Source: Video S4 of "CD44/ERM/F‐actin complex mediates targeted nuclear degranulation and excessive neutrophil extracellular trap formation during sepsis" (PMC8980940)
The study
The authors isolate neutrophils from blood, activate them with PMA (a drug commonly used to induce neutrophil extracellular traps, NETs, which are DNA carrying granule proteins), and ask how granule enzymes, actin and the nucleus behave in activated cells and in sepsis.

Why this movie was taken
It is one of three movies (S2-4, sharing one legend) of living PMA-stimulated neutrophils. Blue is DAPI (DNA), red is F-actin, green is the cell membrane; the grey background looks like transmitted light. Single panel. Live cells were kept at 37°C and 5% CO2 on the confocal microscope stage. The legend says continuous filming for 90 min; whether this file covers all or part of that is unsure. Frame interval, time since PMA and scale are not given; no clock or scale bar is visible in the first and last frames. The cells are probably human, from healthy donors, but the legend does not say. The live F-actin dye is not named.

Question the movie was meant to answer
What happens to the DNA, F-actin and cell membrane of neutrophils over time after PMA?

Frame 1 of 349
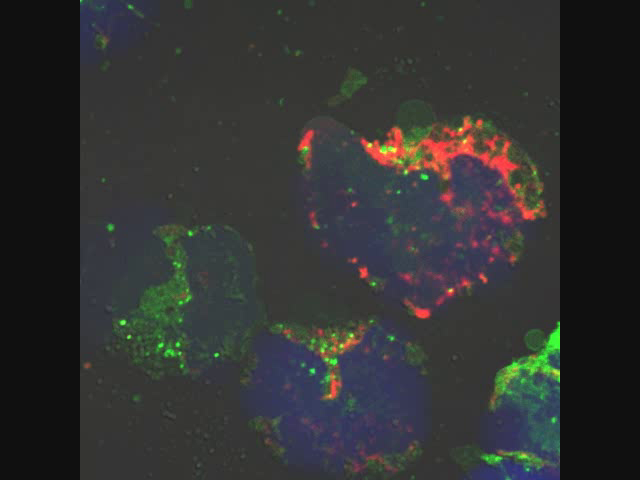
Neutrophils normally keep their DNA packed in a lobed nucleus, surrounded by granule-rich cytoplasm and a cortex of F-actin beneath the plasma membrane, which lets them crawl and engulf microbes. PMA bypasses surface receptors by activating protein kinase C, which switches on the NADPH oxidase. In other studies, the oxidants and granule proteases that follow, notably elastase, dismantle actin and loosen chromatin until the nuclear envelope and then the plasma membrane give way, releasing NETs. This movie tests how DNA, F-actin and membrane change relative to one another.

These cells already look well along that path. Their DNA forms broad, hazy masses that fill most of each cell instead of compact lobes, so the chromatin has probably decondensed and swollen. F-actin no longer makes a continuous cortex: the largest cell holds a thick, ragged bank on one side and scattered clumps elsewhere, while the cell below it keeps a wedge pressed into a cleft in its DNA. Membrane label is mostly granular, probably including internal membranes or vesicles, and pale rounded blebs sit beside two cells. The left-hand cell has almost no F-actin, so neighbours are probably at different stages. DNA escape cannot be judged yet; the faint haze beyond some membrane signal could be leakage or out-of-focus nucleus.

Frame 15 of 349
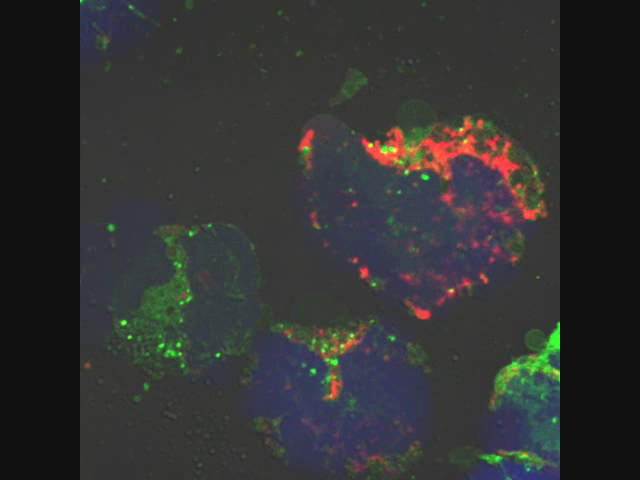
The neutrophils are nearly static over this interval, which suggests that their cytoskeleton has stopped working as a motile machine. In the largest cell, the F-actin bank and nearly every scattered clump keep their places and shapes, and the wedge in the cell below stays in its cleft. A crawling neutrophil remodels its actin within seconds, so these are probably stalled remnants rather than active protrusions, although the unknown frame interval limits that inference. The pale blebs also persist without retracting. In other cells, retraction needs a new actin-myosin cortex under the bleb membrane, which these cells may no longer be able to build.

The DNA masses neither expand nor spill outward visibly, so chromatin swelling is either largely complete or too slow to detect here. The left-hand, actin-poor cell is the only hint of change: the edge of its pale half looks slightly smoother and rounder, perhaps from membrane relaxing or swelling, but a small focus shift could do the same.

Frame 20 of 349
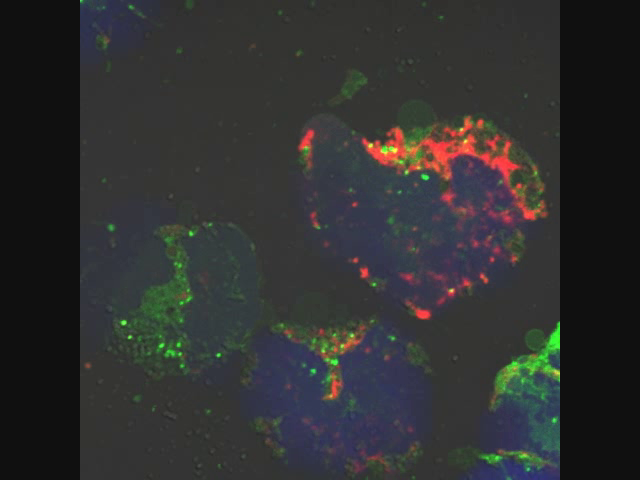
The neutrophils again hold their internal arrangement, which strengthens the view that the remaining F-actin is anchored debris of the old cortex and not a working network. The actin bank, the peripheral clumps in the largest cell and the wedge in its neighbour's cleft keep their positions and brightness, while small loose particles in the medium shift. The actin is therefore neither reorganising nor disassembling further at a rate visible here.

The one possible change is at the membrane: a very faint, rounded patch of membrane label above the wedge-bearing cell looks slightly more distinct. It could be a thin bleb filling where membrane has lost its cortical support, but it is so dim that a small focus change could explain it. The established blebs stay round and do not retract. DNA remains as broad masses with no clear new outflow, so any rupture or NET release is not yet evident.

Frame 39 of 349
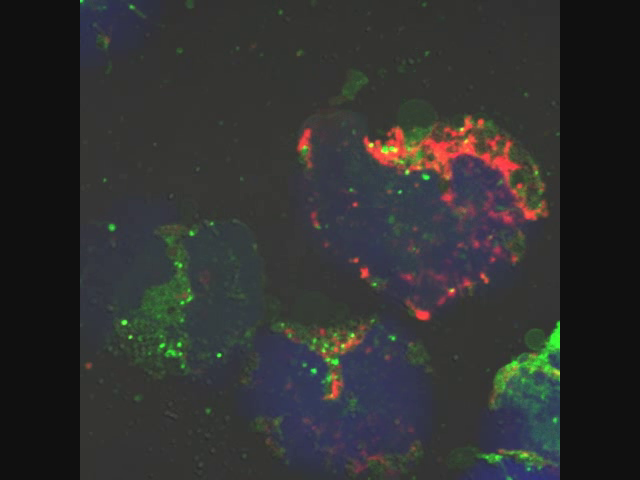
The largest neutrophil now gives way locally at its surface, at a gap in its F-actin. The pale dome between the isolated actin strip and the main actin bank holds its shape for most of the interval. It then broadens toward the bank late and fairly abruptly, becoming fainter with only a thin outline. Membrane without cortical support probably yielded to internal pressure there, so the bleb swelled and its contents thinned. A small breach that let cytosol leak out would look similar. DAPI is so dim that it cannot show whether chromatin moved into the new bulge.

The neighbouring actin strip, bank and clumps stay put and sharp, which argues against a large focus shift and suggests that the membrane can deform without actin reorganising. The actin-poor cell's pale half also bulges slightly farther outward, consistent with slow swelling. Above the wedge-bearing cell, the dim membrane-labelled patch becomes clearer, with a rounded edge and a smaller rounded neighbour. These are most likely thin blebs over the trapped cytoplasm, and an earlier recording of the same cell (video S3) already shows a round, membrane-rimmed bleb there.

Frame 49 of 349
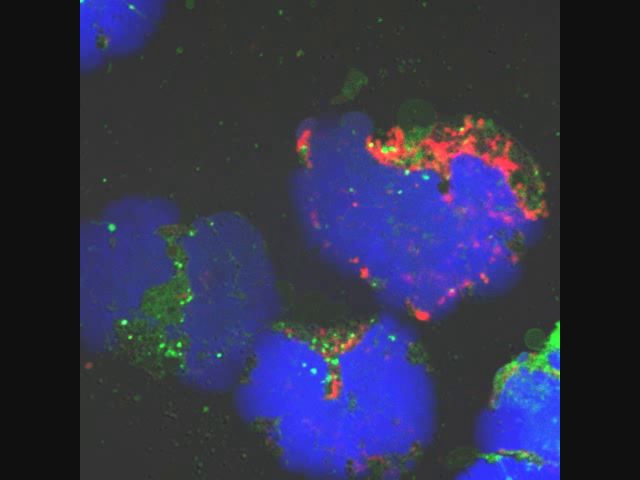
The neutrophils' chromatin now proves to be extensively spread, filling most of each cell and pushing into sites where the cortex is missing. DAPI rises abruptly in every cell at once and then holds steady, so this is more likely a change in acquisition or display than sudden decondensation; dye reaching all the cells together is less likely.

The brighter label shows DNA in two rounded lobes at the actin gap of the largest cell, where the broad faint dome had been. Chromatin probably herniates where membrane lacks F-actin support. DNA also extends past the peripheral actin clumps and past the thin membrane line that outlines the actin-poor cell's pale half, but remains in rounded masses without trailing strands. This could be early extrusion or swelling under membrane too faint to see.

DNA stays out of the bank and wedge, so packed cytoplasm there probably confines it. The main F-actin remnants keep their places.

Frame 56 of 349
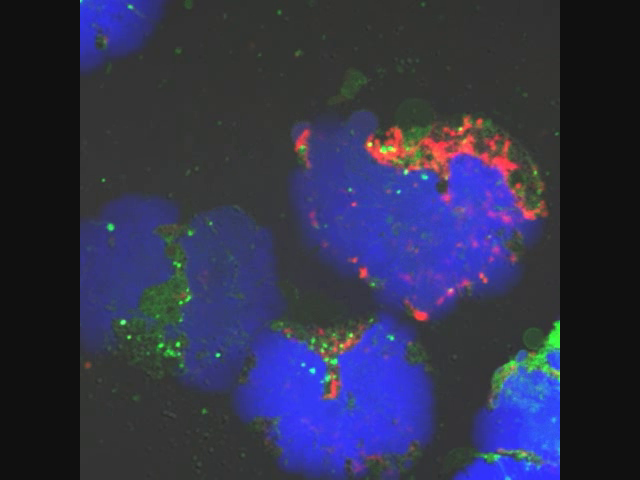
Chromatin in the largest neutrophil keeps pushing out through the actin gap. The two small DNA lobes there move apart, one bulging outward around the isolated actin strip and the other rounding up toward the main bank. Most of this shift comes early, and the lobes then nearly stop. Their smooth, rounded edges suggest that membrane still contains the DNA, whether plasma membrane or residual nuclear envelope, because freed chromatin would be expected to spread as a ragged cloud. The strip itself barely moves, so the DNA is probably bulging past a passive remnant and not being pushed by actin.

The actin-poor cell's pale half also extends slightly farther outward, with a less even rim. Its DAPI signal is fainter than in its neighbours, which could mean more dilute chromatin, though focal depth or dye uptake could also differ. Swelling therefore continues slowly where cortical support is missing. The bank, clumps and wedge hold their form, and no DNA plume is visible.

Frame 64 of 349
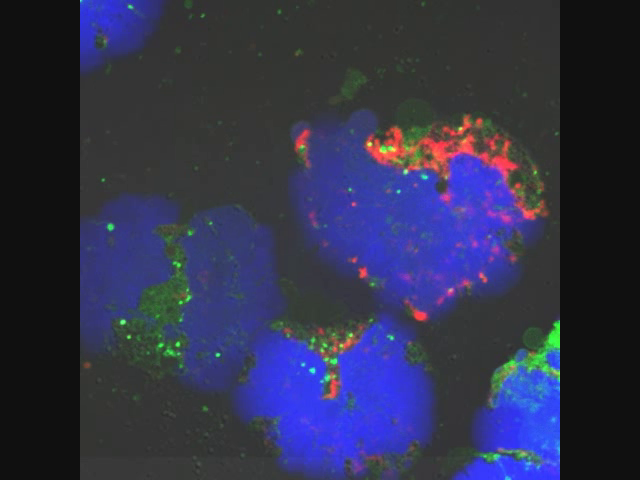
The neutrophils' chromatin keeps pressing outward, but too slowly for one short interval to show much. In the largest cell, both DNA lobes at the actin gap keep their spacing and smooth outline and gain almost nothing. The small DNA protrusion on the strongly membrane-labelled cell is about a tenth larger, and the upper edge of the actin-poor cell's pale half rises slightly. Only one new picture falls in this interval, so a small step like this is all that slow swelling would produce, and it is not evidence that swelling pressure and membrane tension have reached balance.

The actin bank, peripheral clumps and wedge stay fixed, and DNA does not enter them. F-actin therefore neither drives nor visibly resists the movement beyond acting as a passive barrier. The dim membrane-labelled patch above the wedge-bearing cell stays in place with its rounded edge, as expected of a thin, static bleb. Smooth lobes suggest containment, although freed DNA that held together as a gel could also look like this.

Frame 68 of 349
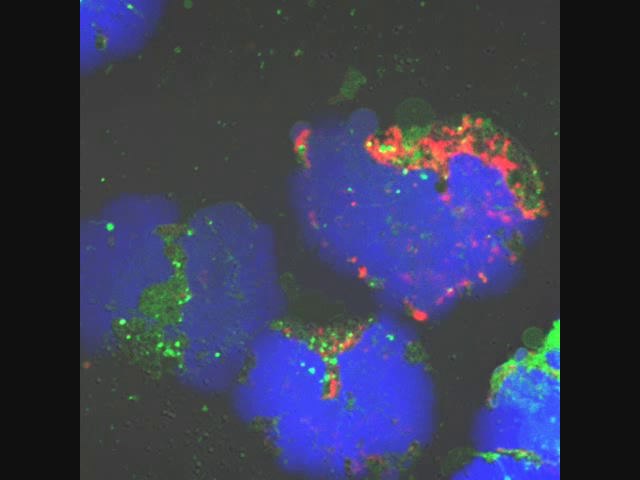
The actin-poor neutrophil's cytoplasm looks arrested even while its chromatin keeps creeping outward. Its membrane-labelled material remains squeezed into the cleft between two broad DNA masses, and the bright granules there keep almost the same spacing, while small particles in the medium shift. In a living neutrophil, granules jostle and stream, so this cytoplasm is probably packed or gelled and trapped by the swollen chromatin, although slow motion could escape detection in the single new picture this interval contains.

The DNA masses do not advance into this cleft, but the upper edge of the pale half again sits slightly higher, and the DNA protrusion on the strongly membrane-labelled cell is again slightly larger. Both steps continue the earlier trend. The grey background lightens everywhere and makes DAPI look slightly paler, so that is not evidence of DNA loss. In the largest cell, the two lobes at the actin gap remain round beside an unchanged bank and strip, which does not settle whether membrane still encloses the DNA.

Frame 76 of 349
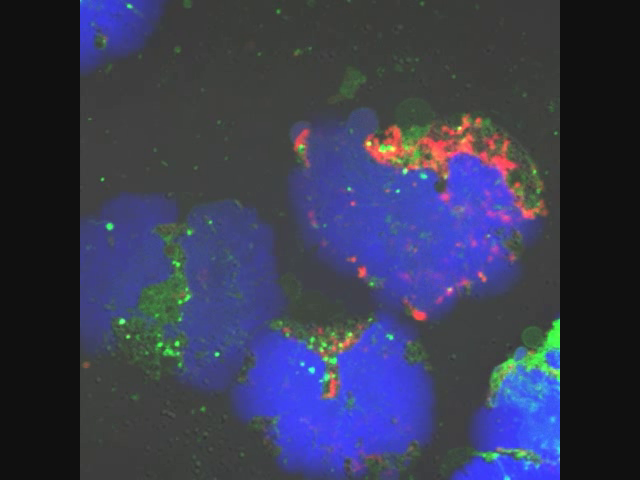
The neutrophils' chromatin continues to swell in small steps at weakly supported surfaces. The actin-poor cell's pale half rises a little farther at its upper edge, and the DNA protrusion on the strongly membrane-labelled cell again gains slightly. In the largest cell, the rounded DNA lobe beside the main actin bank looks marginally larger while keeping a smooth rim. Decondensed chromatin is probably pressing into compliant enclosures. Each step is close to what a focus shift could mimic, but all follow the same direction as before. The bank, isolated strip and peripheral clumps keep their places, so the swelling does not involve visible actin reorganisation.

Above the wedge-bearing cell, the dim membrane-labelled patch keeps its domed outline, and the small pale patch beside the actin-poor cell persists, which fits thin blebs. The granules and F-actin in the wedge hold their arrangement, consistent with trapped, gelled cytoplasm. DNA edges stay hazy without strands or a sudden outflow.

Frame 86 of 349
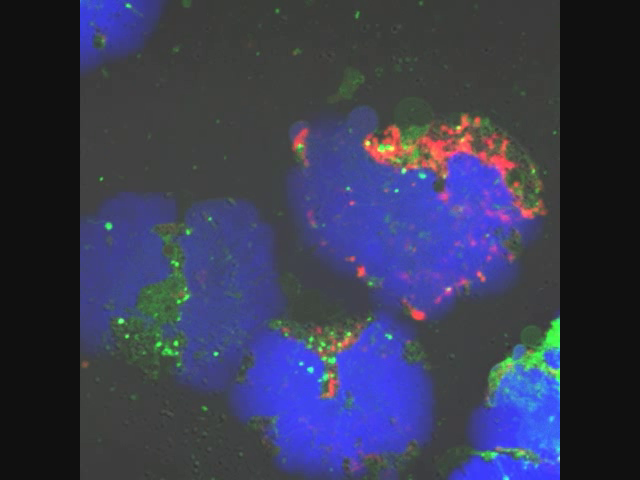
The actin-poor neutrophil's chromatin pushes past the membrane line that had bounded it. The upper edge of its pale half keeps rising, while the thin membrane-labelled line along that edge breaks into short, curled remnants that remain where the edge used to be. Membrane without an actin cortex has probably torn or been overtaken as the chromatin swelled, so DNA there is likely no longer enclosed by it; fading label on an intact membrane is the main alternative.

In the largest cell, the two DNA lobes at the actin gap keep smooth rims and gain slightly. The strip, bank and clumps shift only with the whole field, so this is not actin-driven movement. These cells carry two kinds of rounded protrusion. The domes over the main actin bank and beside the strongly membrane-labelled cell show faint membrane label and little DNA, whereas the lobes at the actin gap and a small, growing one on that same membrane-rich cell contain DAPI signal. Probably chromatin enters a bleb only where no packed cytoplasm or actin separates it from the bleb's base. The even DAPI could also mean dilute DNA fragments.

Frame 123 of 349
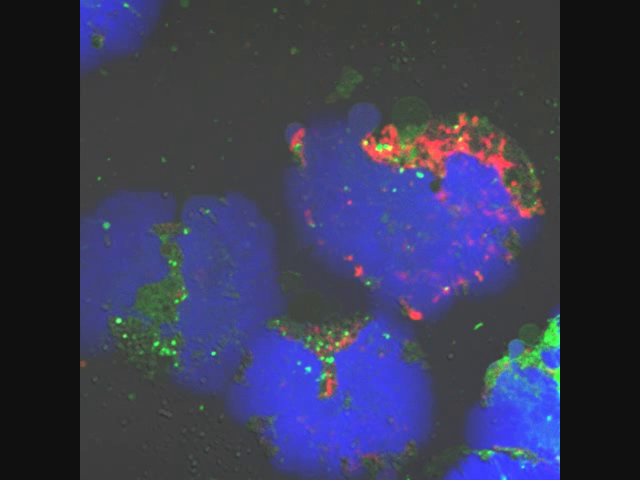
The neutrophils' chromatin is still swelling, and a faint DAPI haze now thickens in the medium between the cells. In the space enclosed by the largest, wedge-bearing and membrane-rich cells, the haze roughly doubles while medium far from the cells stays dark, so DNA or DNA fragments may already be leaking from their soft margins. Light from out-of-focus chromatin could add to it, but the F-actin remnants stay sharp.

The small DNA lobe on the strongly membrane-labelled cell enlarges by about half and stays round, and the lobe beside the actin bank in the largest cell gains slightly. The DNA-poor domes next to both barely change size, which suggests that decondensed chromatin, probably drawing in water and ions as it loosens, supplies the local pressure, rather than whole-cell swelling inflating every bleb. A difference in membrane slack could produce the same contrast.

In the actin-poor cell, the upper DNA edge bulges farther, overtakes the last curled membrane remnants and narrows the notch between the two masses, while the trapped cytoplasm and granules keep their arrangement. The actin bank, strip, clumps and wedge also persist, so this expansion needs no visible actin remodelling. The lobes keep smooth rims, so release looks like slow seepage at the broad margins rather than a burst.

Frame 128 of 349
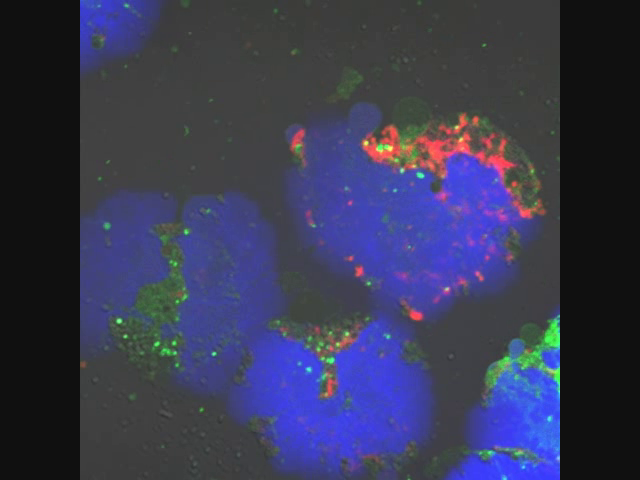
The neutrophils barely change over these few frames, which contain a single new picture, so the chromatin swelling noted last time is too slow to register here. The DNA lobes at the actin gap and on the membrane-rich cell keep their size and smooth rims. This fits gradual expansion of chromatin held in a compliant enclosure, not a sudden rupture, though a cohesive DNA gel could look the same.

Above the wedge-bearing cell, the dim membrane-labelled patch loses a streaky upper edge, leaving its rounded body easier to see, still without evident DAPI. That suits a thin, DNA-poor bleb lying over packed cytoplasm, like the dome over the main actin bank. Beneath it, granules and F-actin keep their arrangement while loose particles in the medium drift away, so the cytoplasm still appears immobilised. The haze between the cells neither spreads nor clears visibly.

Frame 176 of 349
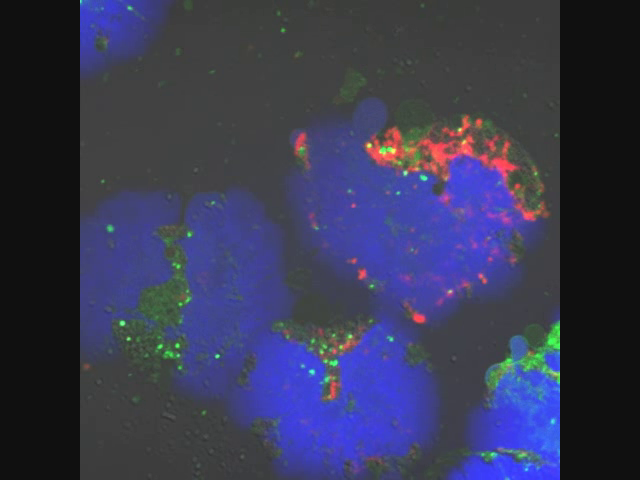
The neutrophils' chromatin continues to swell gradually, and the expansion reaches the broad DNA masses as well as the small lobes. In the largest cell, the lobe beside the actin bank grows and rises farther from the isolated strip, while the small DNA bulge around the strip starts to fade. The two may share contents, so the larger lobe could be draining the smaller, although a leak from the small one would look similar. On the membrane-rich cell, the DNA lobe enlarges by more than a third and lengthens, while a second smooth bulge with faint DAPI becomes clearer on its flank. The actin-poor cell's DNA edge also advances toward its neighbours, beyond the small drift of the whole field.

The DNA-poor domes hardly grow, which again favours pressure from loosening chromatin over uniform inflation of the cells. DAPI pales slightly in the largest and wedge-bearing cells, as expected if the same DNA fills more volume, but it holds steady in the actin-poor cell, and bleaching could explain part of the loss. Actin remnants and granules in the clefts keep their arrangement, so they probably offer passive confinement. The haze between the cells thickens further, so DNA is probably still seeping from the broad margins even though the lobes keep smooth rims.

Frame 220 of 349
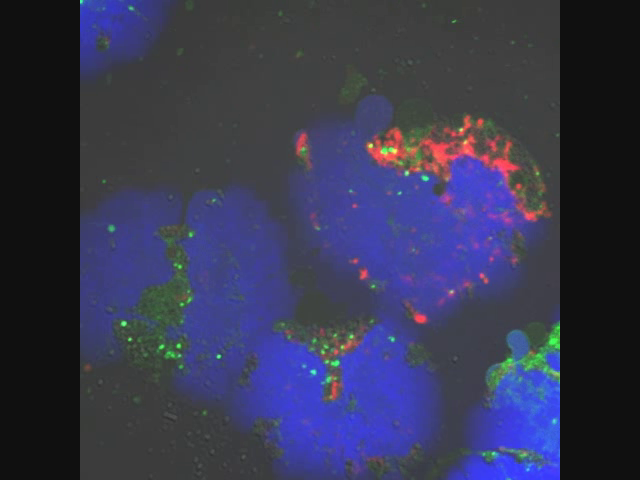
The neutrophils' chromatin keeps swelling slowly, but the two DNA protrusions at the largest cell's actin gap now part ways. The lobe beside the main actin bank widens and rises farther out, still round and smooth, while the small bulge around the isolated strip fades until it is barely visible. The strip stays sharp, so a large focus shift is unlikely. The bulge may have emptied back into the cell body, since a small, tightly curved bleb can drain into a larger connected one, or it may have breached and lost dilute DNA. Faint haze creeps outward along this flank, but too gradually to mark one breach.

On the membrane-rich cell, the DNA lobe enlarges by about a third, and the actin-poor cell's upper DNA edge creeps outward. Between the cells the DAPI haze thickens enough that the rounded blebs above the wedge-bearing cell stand out as dark shapes within it. They exclude DNA, so at least part of the haze probably lies beside them, outside the cells, rather than being stray nuclear light. The DNA-poor domes do not grow but become fainter, perhaps from bleaching of membrane label or loss of contents. The main F-actin remnants and trapped granules keep their arrangement, so expansion still proceeds without visible actin remodelling.

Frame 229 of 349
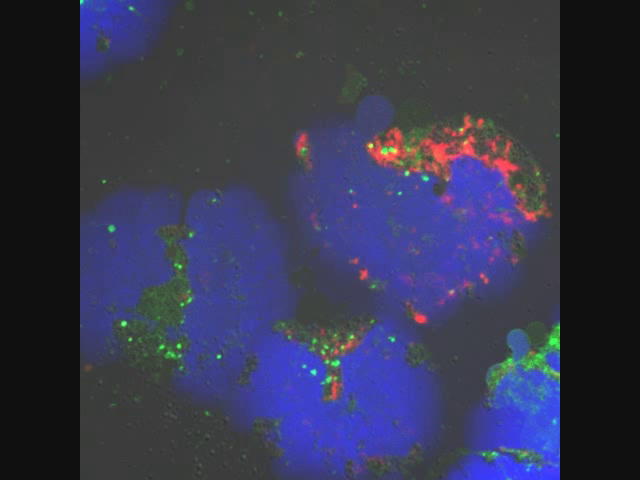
The neutrophils barely change over these few frames, which contain a single new picture, so the chromatin expansion is too slow to register. DAPI pales slightly in every cell together, including cells whose DNA area does not change, so this is an illumination or display effect and not dilution of the largest cell's lobe. The faded bulge around the isolated strip does not return, so its loss was lasting and not a flicker; drainage and breach remain equally open.

The membrane-rich cell offers the better evidence on containment. Its DNA lobe keeps a rounded head on a narrower neck, and both the lobe and the flank bulge have a thin rim carrying membrane label. Chromatin there has probably squeezed through a gap in the packed cytoplasm into a membrane-bounded bleb. The largest cell's lobe shows no such clear rim, so a cohesive DNA gel remains possible there. Actin remnants and trapped granules hold their places, and the haze between the cells shows no sudden surge.

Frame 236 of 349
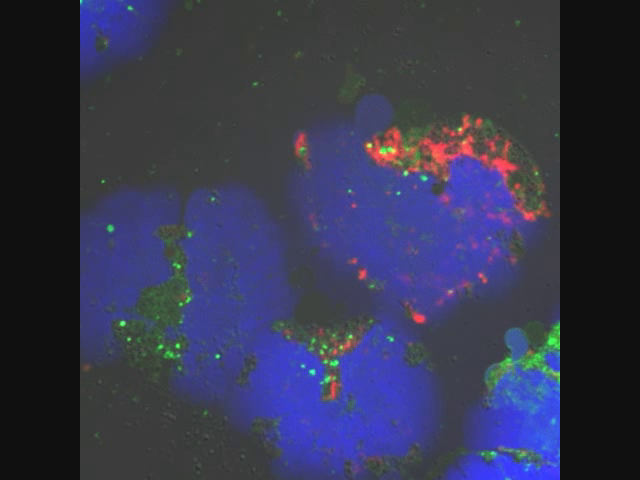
The neutrophils show no resolvable change over these few frames, so their loosened chromatin is either near mechanical balance or swelling too slowly to register. The largest cell's DNA lobe beside the actin bank keeps its size and smooth rim, and the bulge around the isolated strip remains absent. The small displacement shared by DNA, F-actin and granules is whole-field drift, not motility.

On the membrane-rich cell, the DNA lobe keeps its rounded head and narrower neck, and the flank bulge keeps its thin membrane-labelled rim. A stable neck suggests that the packed cytoplasm around it still acts as a stiff collar, with the chromatin behaving as a soft gel that neither pulls back nor pours through. Loose particles in the medium change position while the actin clumps and the wedge's granules keep their spacing, so immobility still belongs to the cells and not to their surroundings. No DNA strands or plume appear.

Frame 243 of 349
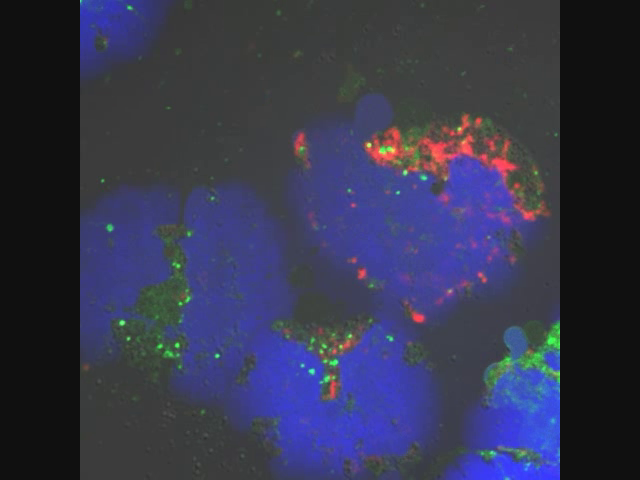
The neutrophils show no resolvable change, and this interval contains a single new picture, so their chromatin is either near mechanical balance or swelling too slowly to register. DNA, F-actin and granules stay in register with one another. The largest cell's DNA lobe and the membrane-rich cell's necked lobe keep their size and smooth rims.

The wedge-bearing cell again shows where the faint DNA signal lies. The two rounded, membrane-labelled areas over its trapped cytoplasm persist and look darker than the DAPI haze around them. They are therefore real thin blebs or vesicles that exclude DNA. If the haze were only out-of-focus nuclear light, it should overlie them too, so part of it is probably dilute DNA or DNA fragments between the cells; free dye would not fluoresce strongly without DNA. The actin clumps and wedge granules keep their spacing, and no strands or sudden outflow appear.

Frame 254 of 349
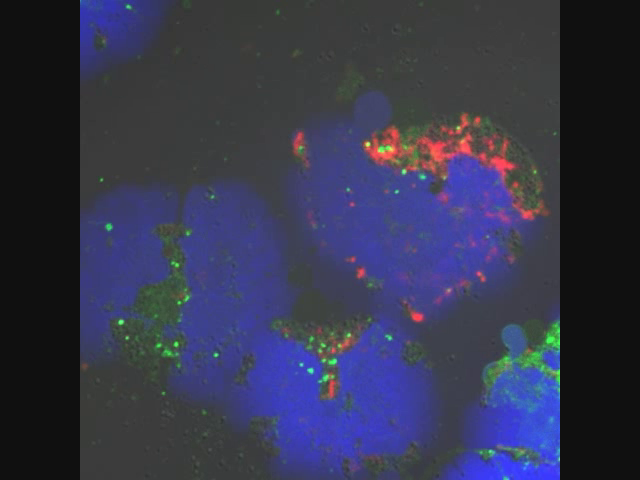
The neutrophils barely change, so their loosened chromatin remains near balance or swells too slowly to resolve. After allowing for a small drift of the whole field, the largest cell's DNA lobe rises at most a sliver. The membrane-rich cell's lobe may have a slightly fuller head on the same narrow neck, but both differences are close to frame-to-frame jitter. The actin bank, peripheral clumps and wedge granules keep their spacing, and no DNA strands or plume appear.

The membrane-rich cell also carries a stable, lacy membrane label over its main DNA mass, which its neighbours largely lack. This could be internal membrane, perhaps including fragments of nuclear envelope or ER. In other studies of NET formation the envelope breaks up before chromatin fills the cell. If so, this cell may be at an earlier stage, though plasma membrane folded over the DNA or uneven dye uptake could look the same. Its DNA lobe still carries membrane label, which supports containment there.

